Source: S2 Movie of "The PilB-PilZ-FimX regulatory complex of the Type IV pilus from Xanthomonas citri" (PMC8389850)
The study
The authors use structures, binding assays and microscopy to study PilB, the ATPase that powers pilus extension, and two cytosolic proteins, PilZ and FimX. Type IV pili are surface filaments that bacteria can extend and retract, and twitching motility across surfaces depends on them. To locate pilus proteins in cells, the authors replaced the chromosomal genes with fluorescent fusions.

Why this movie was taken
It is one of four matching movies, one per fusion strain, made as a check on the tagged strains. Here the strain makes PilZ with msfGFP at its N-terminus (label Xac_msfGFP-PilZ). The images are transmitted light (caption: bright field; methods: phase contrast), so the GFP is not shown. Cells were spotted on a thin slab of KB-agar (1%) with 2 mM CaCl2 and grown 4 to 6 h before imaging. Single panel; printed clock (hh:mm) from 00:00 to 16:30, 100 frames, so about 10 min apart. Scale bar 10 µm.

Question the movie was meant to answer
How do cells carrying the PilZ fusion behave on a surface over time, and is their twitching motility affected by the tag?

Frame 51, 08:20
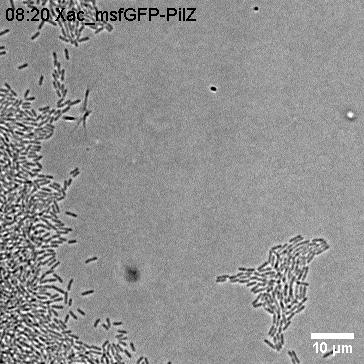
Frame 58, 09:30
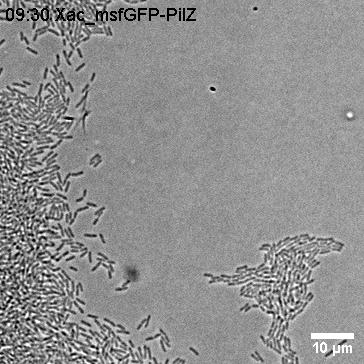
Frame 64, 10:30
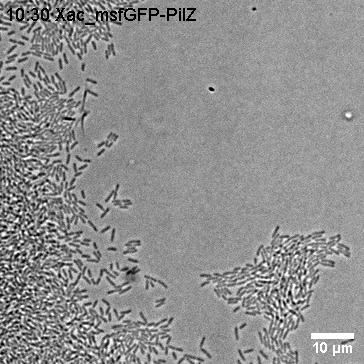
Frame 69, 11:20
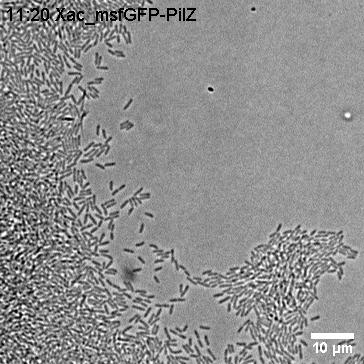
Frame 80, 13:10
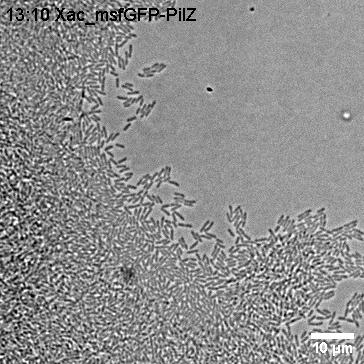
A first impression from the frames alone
Small rafts appear to travel steadily along nearly straight outward paths for an hour or more. Seen: a compact group of about 2-5 side-by-side rods lies slightly farther out along the same diagonal line in each sampled frame from 09:30 (frame 58) to about 12:10 (frame 74). I estimate 13-15 µm net, or about 5 µm/h, roughly along the rods' long axis. A second small raft moves about 5 µm on a similar bearing between 13:10 and 14:00. Fixed debris drifts slightly the other way, so stage drift does not explain this. Earlier notes described these pieces as separate and intermittent; joined up, they look like persistent migration. Inference: rods in a raft may share polarity, with pili at the same leading pole. Alternatives are a gradient-guided bias away from the colony, or carriage by an advancing liquid film. Raft identity between 10-min frames is inferred and the member count changes.

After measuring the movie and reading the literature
Small bacterial rafts creep outward ahead of colony
Two small bundles of twitching bacteria were followed creeping outward ahead of the colony for one to three hours, but we found no sign that bundles go straighter than lone cells, and the one followed longest kept about the same average pace as the colony edge behind it.

What cannot be tested comes first: no pilus or retraction mutant was filmed, this movie shows no GFP, and frames are 10 min apart. Cause is therefore inferred.

The reader joined sparse stills and proposed that small rafts of Xanthomonas citri travel outward almost straight for over an hour. At full frame rate both named rafts do (2 of 2). After registration on debris, raft 1 can be seen in every frame 58-76. Direction-neutral tracking gives 9.6 µm net over a 10.2 µm path (frames 56-66), then 5.8 over 5.9 µm (67-76); the joined track is about 15 µm in 2.7 h, using a tracker that favours the outward tip. Raft 2 covers 7.4 µm with straightness 0.92; random headings would give about 0.4. Debris tracked the same way goes nowhere.

Two details need correcting. Raft 1 is not a fixed set of cells: it swells, then a front part leaves rear cells behind at 66-67, where a strict tracker loses it. And groups travel a median 27 deg off their long axis.

Straight outward travel is not the rule. Only 14 of 22 longer tracks here, 19 of 52 in the FimX movie and 5 of 18 in the PilB movie beat random headings. In FimX, 18 of 31 raft windows moved under 2 µm in 40 min; of the 13 that moved more, 11 went outward. Nor are rafts straighter than lone rods: medians 0.87 and 0.89 here (p = 0.88; 0.15 at longest windows, singles higher), 0.70 and 0.89 in FimX; PilB has too few rafts. Linking was incomplete, so equality is not proven. The dense front averages 4.3 µm/h, close to raft 1, so groups that turn back may simply be swallowed.

Shared polarity is plausible. In S6, same fusion, rafts carry PilZ foci at outward ends (93 of 101 foci, crude and with repeats), and the paper states leading-pole localisation at the colony edge. Growth pushing is less likely but not excluded, since the gap behind raft 1 was at first only 1-3 µm. Gradient bias cannot be separated from selection.

The paper says wild-type cells leave the colony alone or in small groups and pilus mutants do not, and shows free rafts. Leading-edge rafts are long known in Pseudomonas. What remains new is a pair of measured tracks.

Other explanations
1) Selection at a moving front (about 50% as contributor): groups that turn back are absorbed. For: front 4.3 vs raft about 5 µm/h; parked groups exist in S1. Outward among windows moving over 2 µm, all sizes: 31 of 41 in S1, 14 of 15 in S3; pairs and rafts only, 25 of 32 and 4 of 4. Against as sole cause: supplies no motion. 2) Pushing by growth (10-15%): against, the gap behind raft 1; for, the gap was only 1-3 µm and trailing cells touched it at frames 61-66. 3) Liquid film (5%): against, the raft turns and sheds cells while a lone rod beside it (67-72) turns by about 70 deg; no film edge seen; no direct test. 4) Gradient bias (15% as contributor): not separable from rival 1 here. 5) Stage drift: excluded. 6) Different groups joined by eye: unlikely within 58-66 and 67-76; at 66-67 there was partial turnover and identity is not proven.

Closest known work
Nearest: PMC8389850 (source, passages opened): same organism, migration in small groups, leading-pole foci; no tracks. PMC5253354 (passages opened): P. aeruginosa leading-edge vanguard rafts needed to enter new territory; interstitial assay, imaged every 2 s, rafts disassemble in narrow furrows. PMC4306409 (passages opened): review of vanguard rafts of aligned cells, eDNA as proposed glue. PMC4355966 (one passage opened): leading-edge rafts lost in non-twitching pilin mutant, the control missing here. PMC7330051 (passages opened): simulated twitchers; direction memory inside clusters nearly as large as for a solitary twitcher. PMC3710876: tried, not in the open collection. Left as new: only the numbers (two X. citri rafts, about 5 µm/h on 10-min frames) and the shedding of rear cells by one raft.

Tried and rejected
First segmentation took noise and debris as tracks; replaced with darkness and static-object filters [17, 18]. An area cut of 1.9 µm2 for singles was too small; re-binned at 3.0 and 5.5 [18, 25]. A first front-position method jumped between frames and was dropped [19] for a density edge, noisy after frame 80 [24]. The outward-tip tracker is kept only as a join and flagged as biased [29]. A stricter tracker broke at 66-67 [37]. A raft advantage in persistence was looked for and not found in S2 or S1; S3 had 3 raft windows, too few to say (0.93 vs 0.86 for 16 singles) [25, 38]. An earlier draft of this report misadded the outward counts in S1; they are corrected here from a check.

